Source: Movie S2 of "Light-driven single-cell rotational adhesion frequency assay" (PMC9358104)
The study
The authors use two focused laser beams on a microscope, 785 nm to trap a single cell by optical force and 532 nm to heat a light-absorbing gold-coated glass substrate. Together they are meant to hold the cell beside the beam and exert a torque on it, so that contact between cell-surface receptors and ligands on the substrate can be studied under shear.

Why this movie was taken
It is one of several example recordings of single yeast cells over a substrate coated with the lectin concanavalin A, which binds mannosides on the yeast surface. The text does not say which yeast strain this is (S. cerevisiae and C. albicans were both used). Single panel, colour camera image through a 100x oil objective, no fluorescent label. The small yellow spot is not identified in the paper; it may mark the laser focus. No clock is printed; the camera ran at 20 frames per second for adhesion analysis, but the playback speed is not stated. Scale bar 5 µm.

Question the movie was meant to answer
How does a single yeast cell behave over the coated substrate when the lasers act on it?

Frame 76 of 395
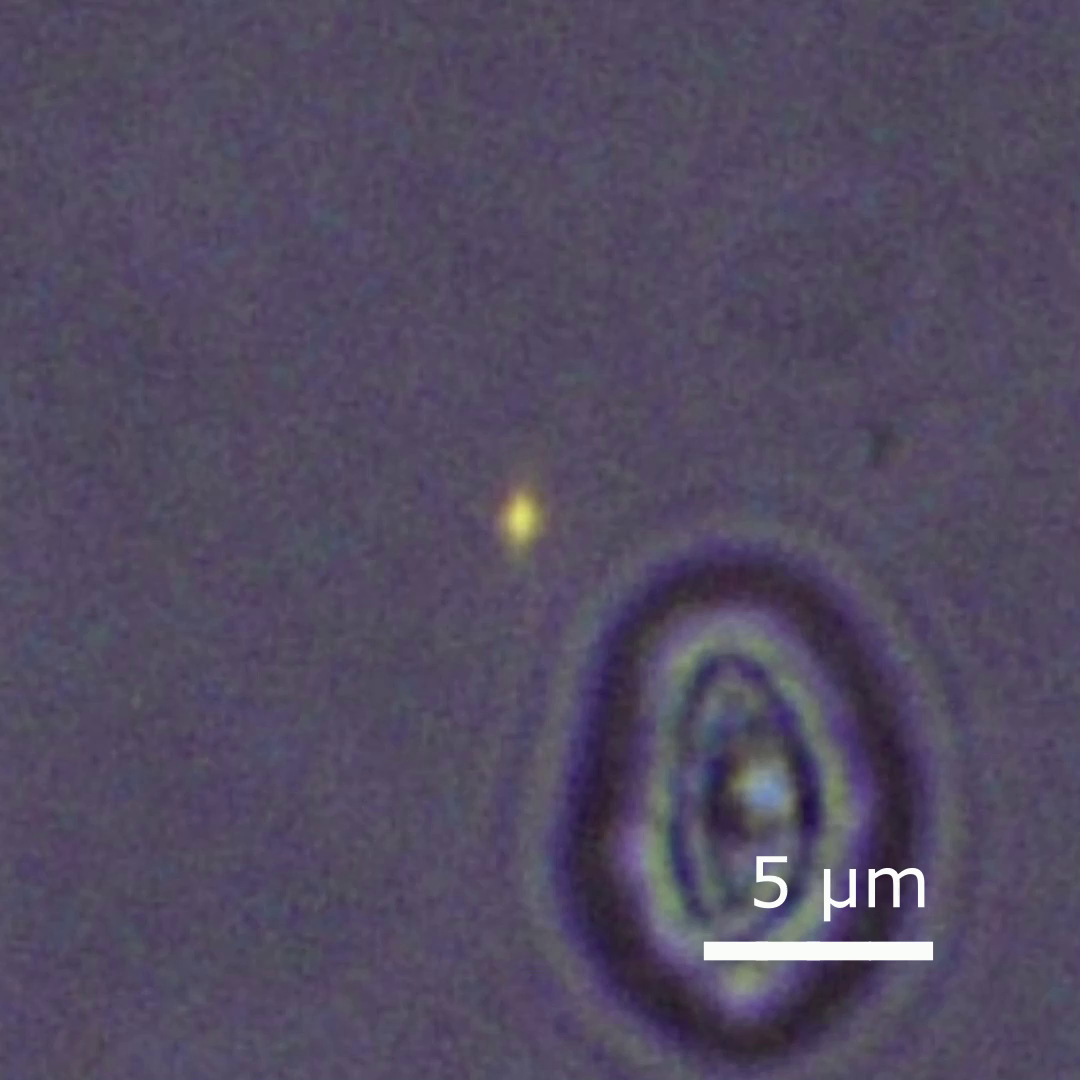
The system is a single budding yeast cell above a lectin-coated surface. Its wall has an inner mesh of β-glucan and some chitin, covered by mannoproteins whose mannose-rich chains face outward. Concanavalin A on the substrate has several binding sites for these sugars, so each contact can form a few weak, reversible bonds or, with time, many that together anchor the cell. Yeast cannot swim or crawl, and the stiff wall holds its shape, so any fast displacement or turning must come from outside: optical force, heat-driven flow or Brownian motion. In this assay the driven rotation is out of plane: a trapped cell rolls, bringing fresh wall past the ligands under shear (PMC10189788). The opening title calls this example direct adhesion, in real time; that is the authors' label, still to be checked against the cell's behaviour.

Here the cell is an elongated ovoid with one end narrower and no clearly separate bud. Its long axis can report turning in the plane, while rolling should show as interior features crossing the cell. The cell lies beside the presumed laser focus, its centre roughly 8 µm away, so the beam is not directly on it. The thick dark outline is partly a refraction and focus effect and overstates the cell's width. The bright interior spot may be a refractile granule or light focused by the cell itself. One frame cannot tell whether the cell is free, trapped or already bound.

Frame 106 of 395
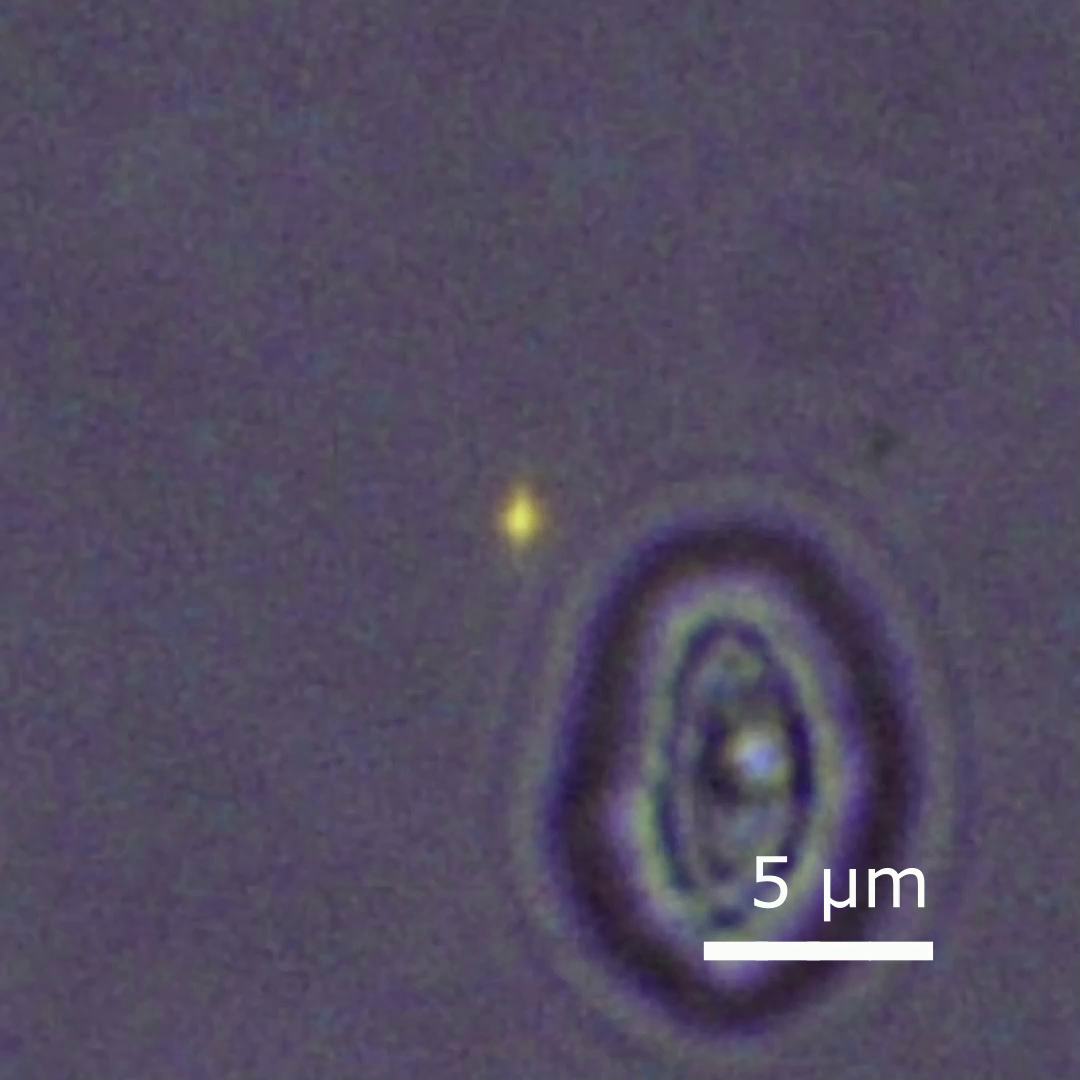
The yeast cell is creeping toward the presumed laser focus, so it is probably not firmly anchored to the lectin. It moves about 0.6 µm, more than half of it by frame 96, bringing its centre from roughly 8 to just over 7 µm from the focus. It also jitters sideways by about 0.2 µm, as a loosely held cell would. Mannoprotein tethers are short, so many concanavalin A bonds should have pinned the wall against such a glide; brief single bonds remain possible.

The cause of the pull is open. Optical gradient forces fade quickly away from a tight focus, which favours heat-driven flow or thermal-gradient forces near the wall; yet in this assay capture is attributed to the gradient force of the 785 nm beam, with heat-driven flow powering rotation (PMC10189788), and the recording does not show which beam is on. Slow stage drift is also possible, because the one fixed speck could be on the optics rather than the substrate. The long axis rocks by about 6° and swings back, as a free cell's would, and the interior features keep their places, so the cell is not rolling and no new mannans are being swept across the lectin.

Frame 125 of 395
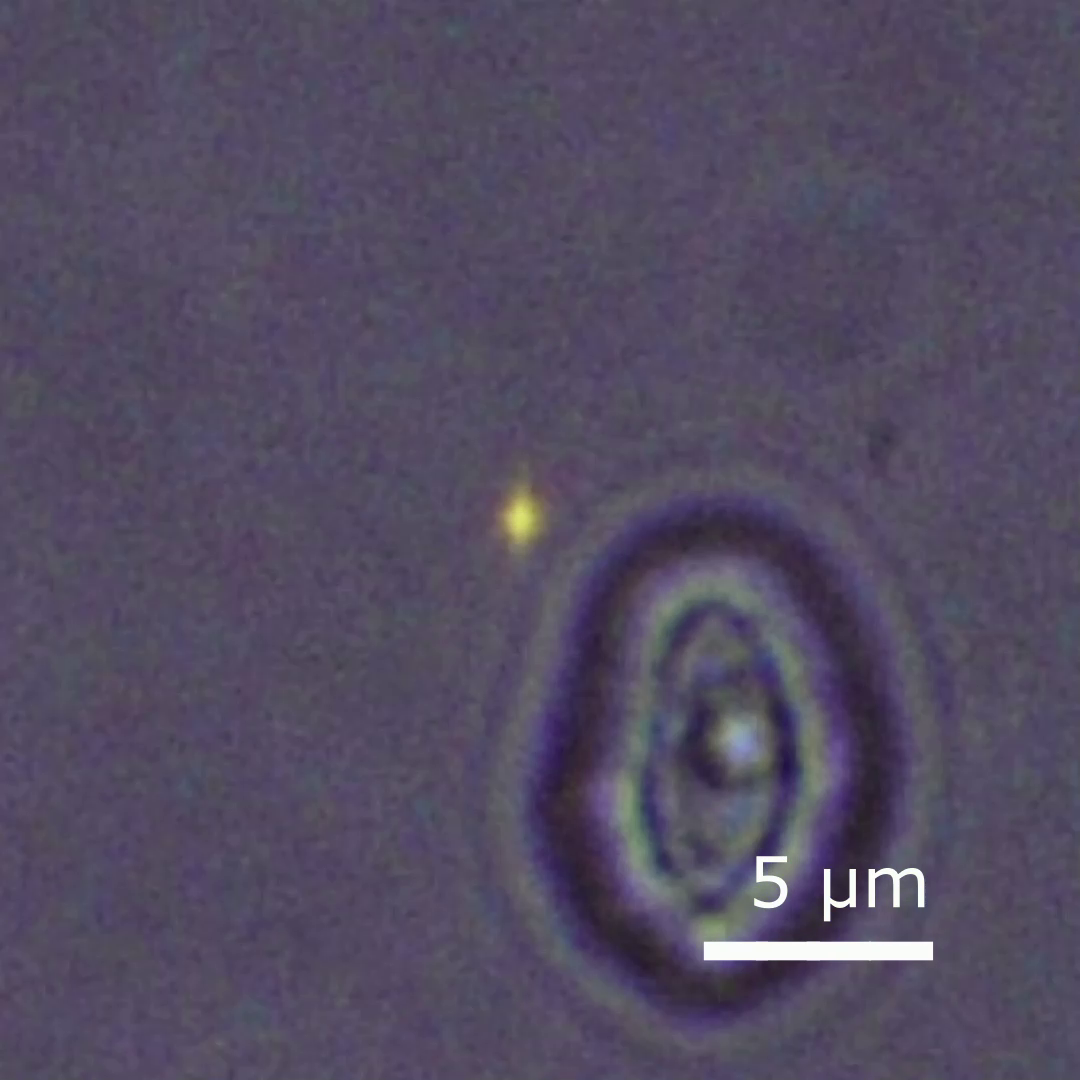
The yeast cell is still being drawn in, and the wall mannans are not holding it in place. It moves about another 0.5 µm, bringing its centre from about 7.35 to 6.85 µm from the presumed laser focus. The approach is gradual, with small sideways jitter like that of a cell held loosely in fluid. Any concanavalin A bonds that do form must be few or short-lived, because a cluster of them should have stopped the glide. The cell could also be sliding just above the lectin, out of reach of its mannan chains.

A second displacement toward the same spot strengthens the case for a laser-driven pull over Brownian wandering; steady stage drift remains possible. The cell also turns freely: its near end leans away from the focus, so the long axis has swung about 12° since frame 92, reaching its extreme near frames 116-120 and then easing back. The interior features turn with it as one body, with no roll. A swing that points the near end away from the beam looks more like thermal wander than a driven torque, and shows that nothing is fixing the cell's orientation.

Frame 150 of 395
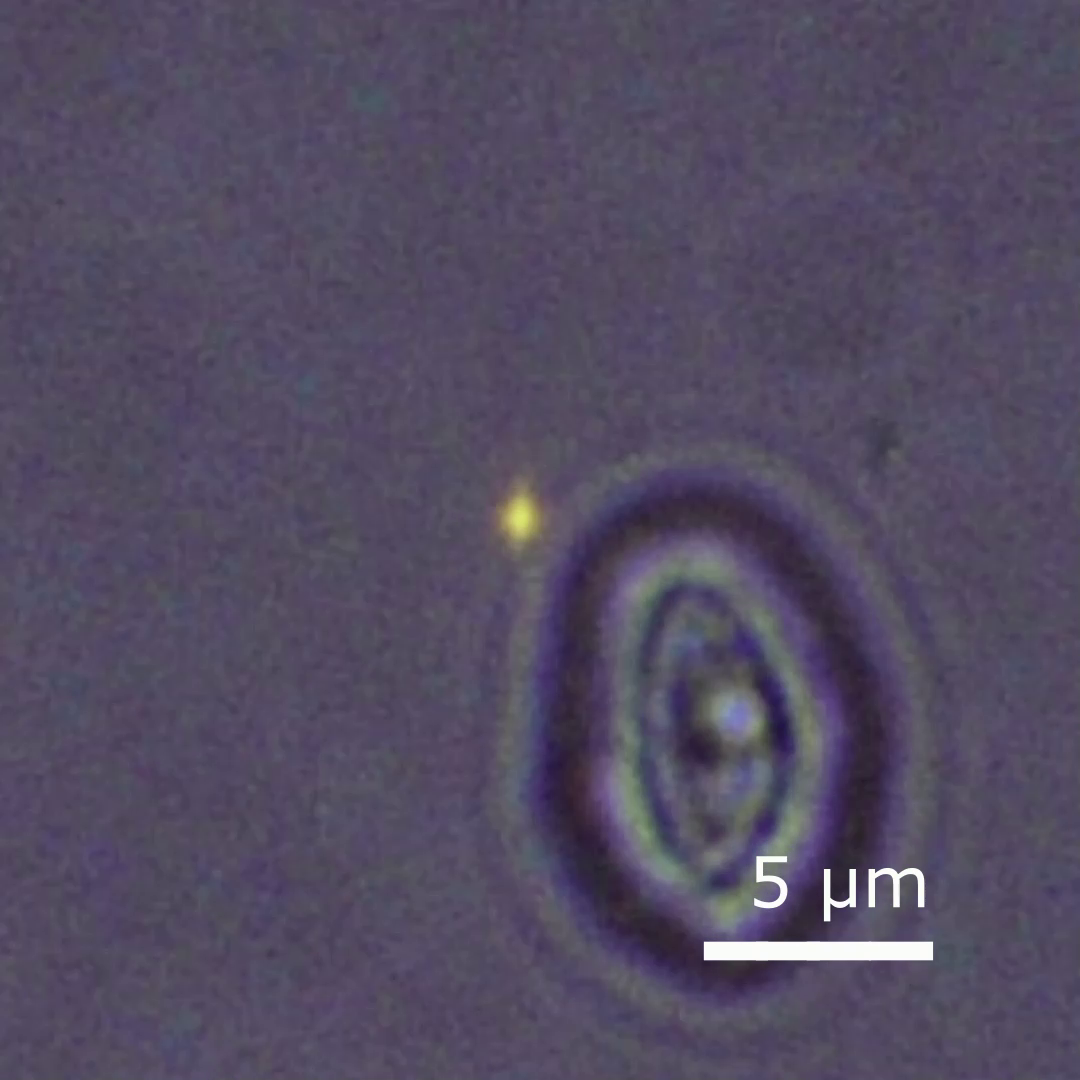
The yeast cell keeps closing on the presumed laser focus, still without arresting on the lectin. Its centre advances another 0.5 µm, to about 6.4 µm from the focus, in small steps rather than a jump. The mannan-concanavalin A contacts are therefore still too few or too brief to pin the wall, or the cell is gliding just out of their reach.

The cell also swings back the other way. Its near end now leans toward the focus, turning the long axis by roughly 10°, most of it after frame 140, while the shallow indentation in the flank facing the beam smooths out. A stiff wall would not reshape this quickly, so the cell has probably rolled or tipped slightly, although a small change in height could also alter its outline. The nearer end may be feeling a stronger pull, which would give a weak torque, but this turn mostly undoes the earlier opposite swing and is no larger than it, so thermal wander explains it as well. It is not yet sustained rotation.

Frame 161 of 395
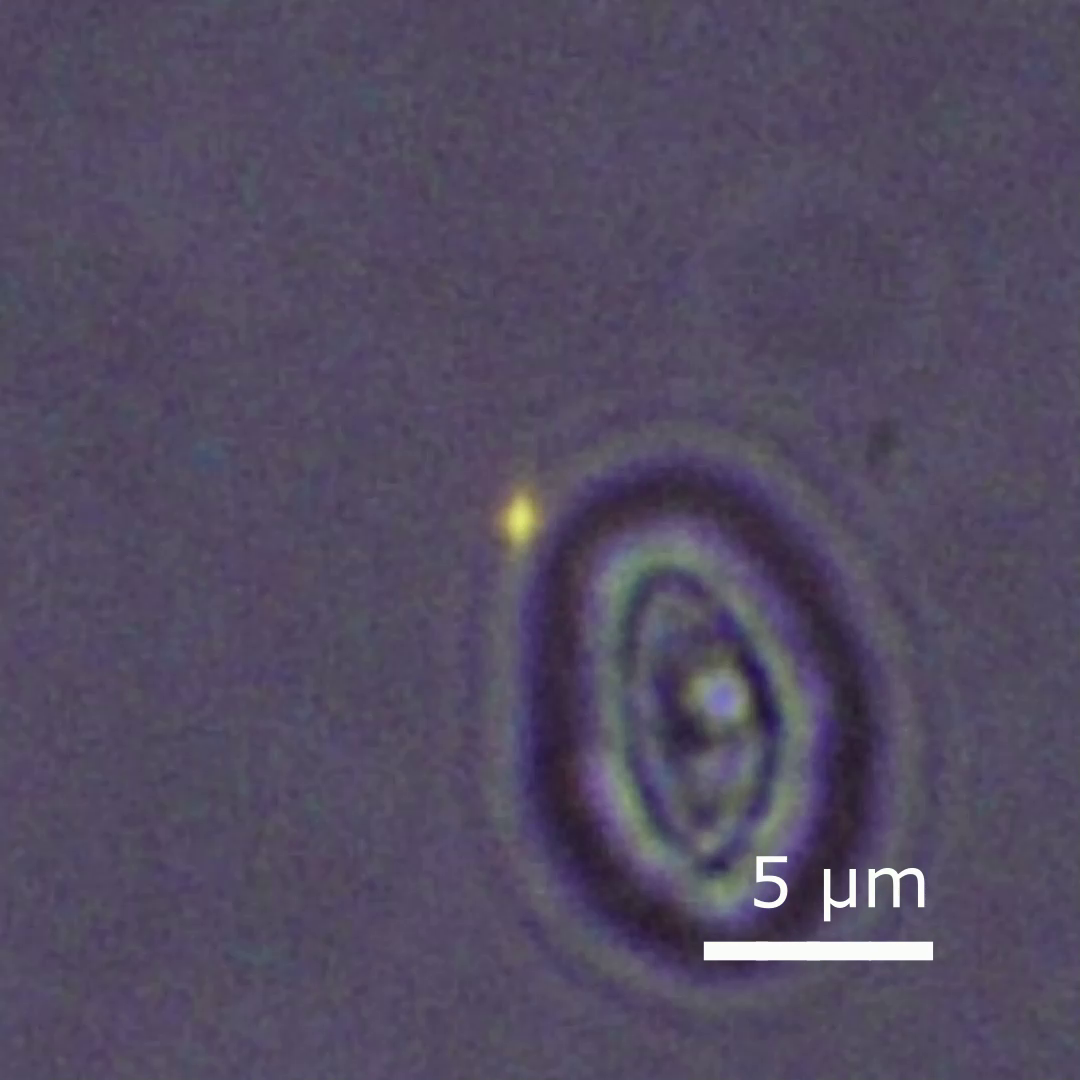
The yeast cell is drawn in faster, and its body is still turning as it goes. Its centre moves another 0.4 µm or so, to about 5.9 µm from the presumed laser focus, in less than half the frames the previous similar advance took. Such a speed-up weakens the case for steady stage drift and fits a pull that strengthens near the beam, although Brownian steps could contribute over so short an interval. The wall mannans still form no anchor to concanavalin A strong enough to stop the cell.

The near end keeps swinging toward the focus, adding 4-5°, and the interior spot travels with the long axis, so the stiff cell is turning as one body. The whole swing back since frame 120 now amounts to about 17°, a little more than the 12° swing in the opposite direction before it. A weak torque on the nearer end is possible, but a free cell that has just wandered one way can wander back, so only continued turning the same way would establish driven rotation.

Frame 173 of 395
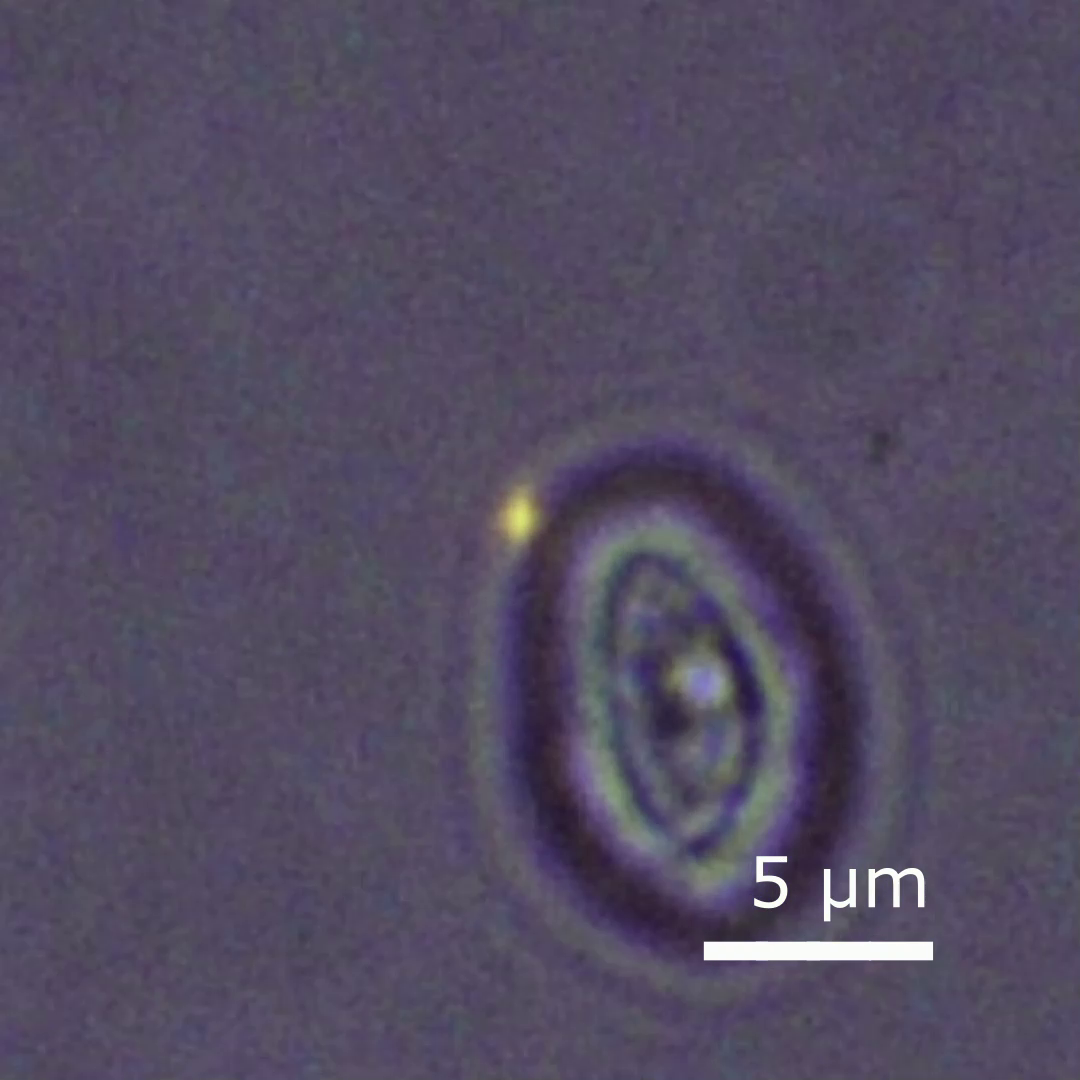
The yeast cell is now being drawn up to the presumed laser focus, with no sign of capture by the lectin. Its centre holds almost still until about frame 165, then moves 0.5-0.6 µm, ending roughly 5.4 µm from the focus, where its refractile rim begins to meet the spot. The brief pause could be a short-lived mannan-concanavalin A bond letting go, but thermal jitter or uneven flow would look the same, and the resumed glide rules out lasting anchorage.

The turning has not kept pace. The long axis wobbles by 2-3° and ends where it began, and the interior spot keeps its place in the cell. This weakens the earlier suggestion of a torque: the tilt may have been a one-time alignment to the pull, or a thermal excursion. In companion recordings of this assay, cells begin to roll only once they sit over the beam, so the absence of rotation here says nothing yet about the wall bonds.

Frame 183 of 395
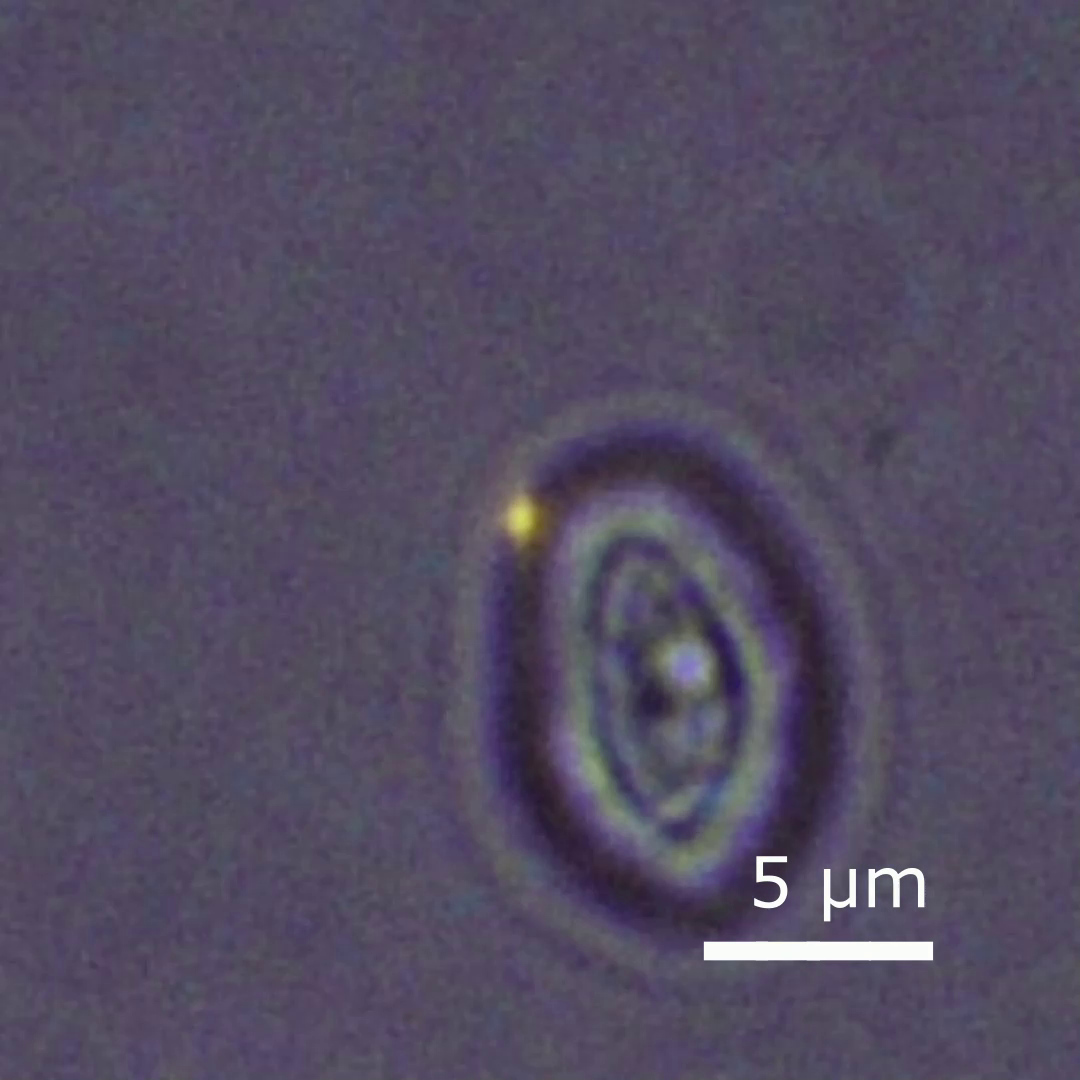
The yeast cell's outer rim now reaches the presumed laser focus, and wall mannans have still not anchored the cell to the lectin. Its centre advances another 0.5-0.6 µm, to about 4.8 µm from the focus, in small forward steps with brief backward ones. That fits a directed pull with thermal jitter on top, while any concanavalin A bonds are too few or short-lived to resist it. The fixed speck does not move with the cell, which argues against stage drift unless the speck is on the optics.

The spot now overlaps the dark rim near the end facing it, but the true wall probably lies slightly further in. The beam may therefore be close enough for optical gradient force on the cell to become strong, whatever drew it in from farther out. The long axis changes by only 1-2°, within its wobble, and the interior spot keeps its place. Contact with the beam's edge has not yet produced visible rotation, so the wall bonds remain untested under rotational shear.

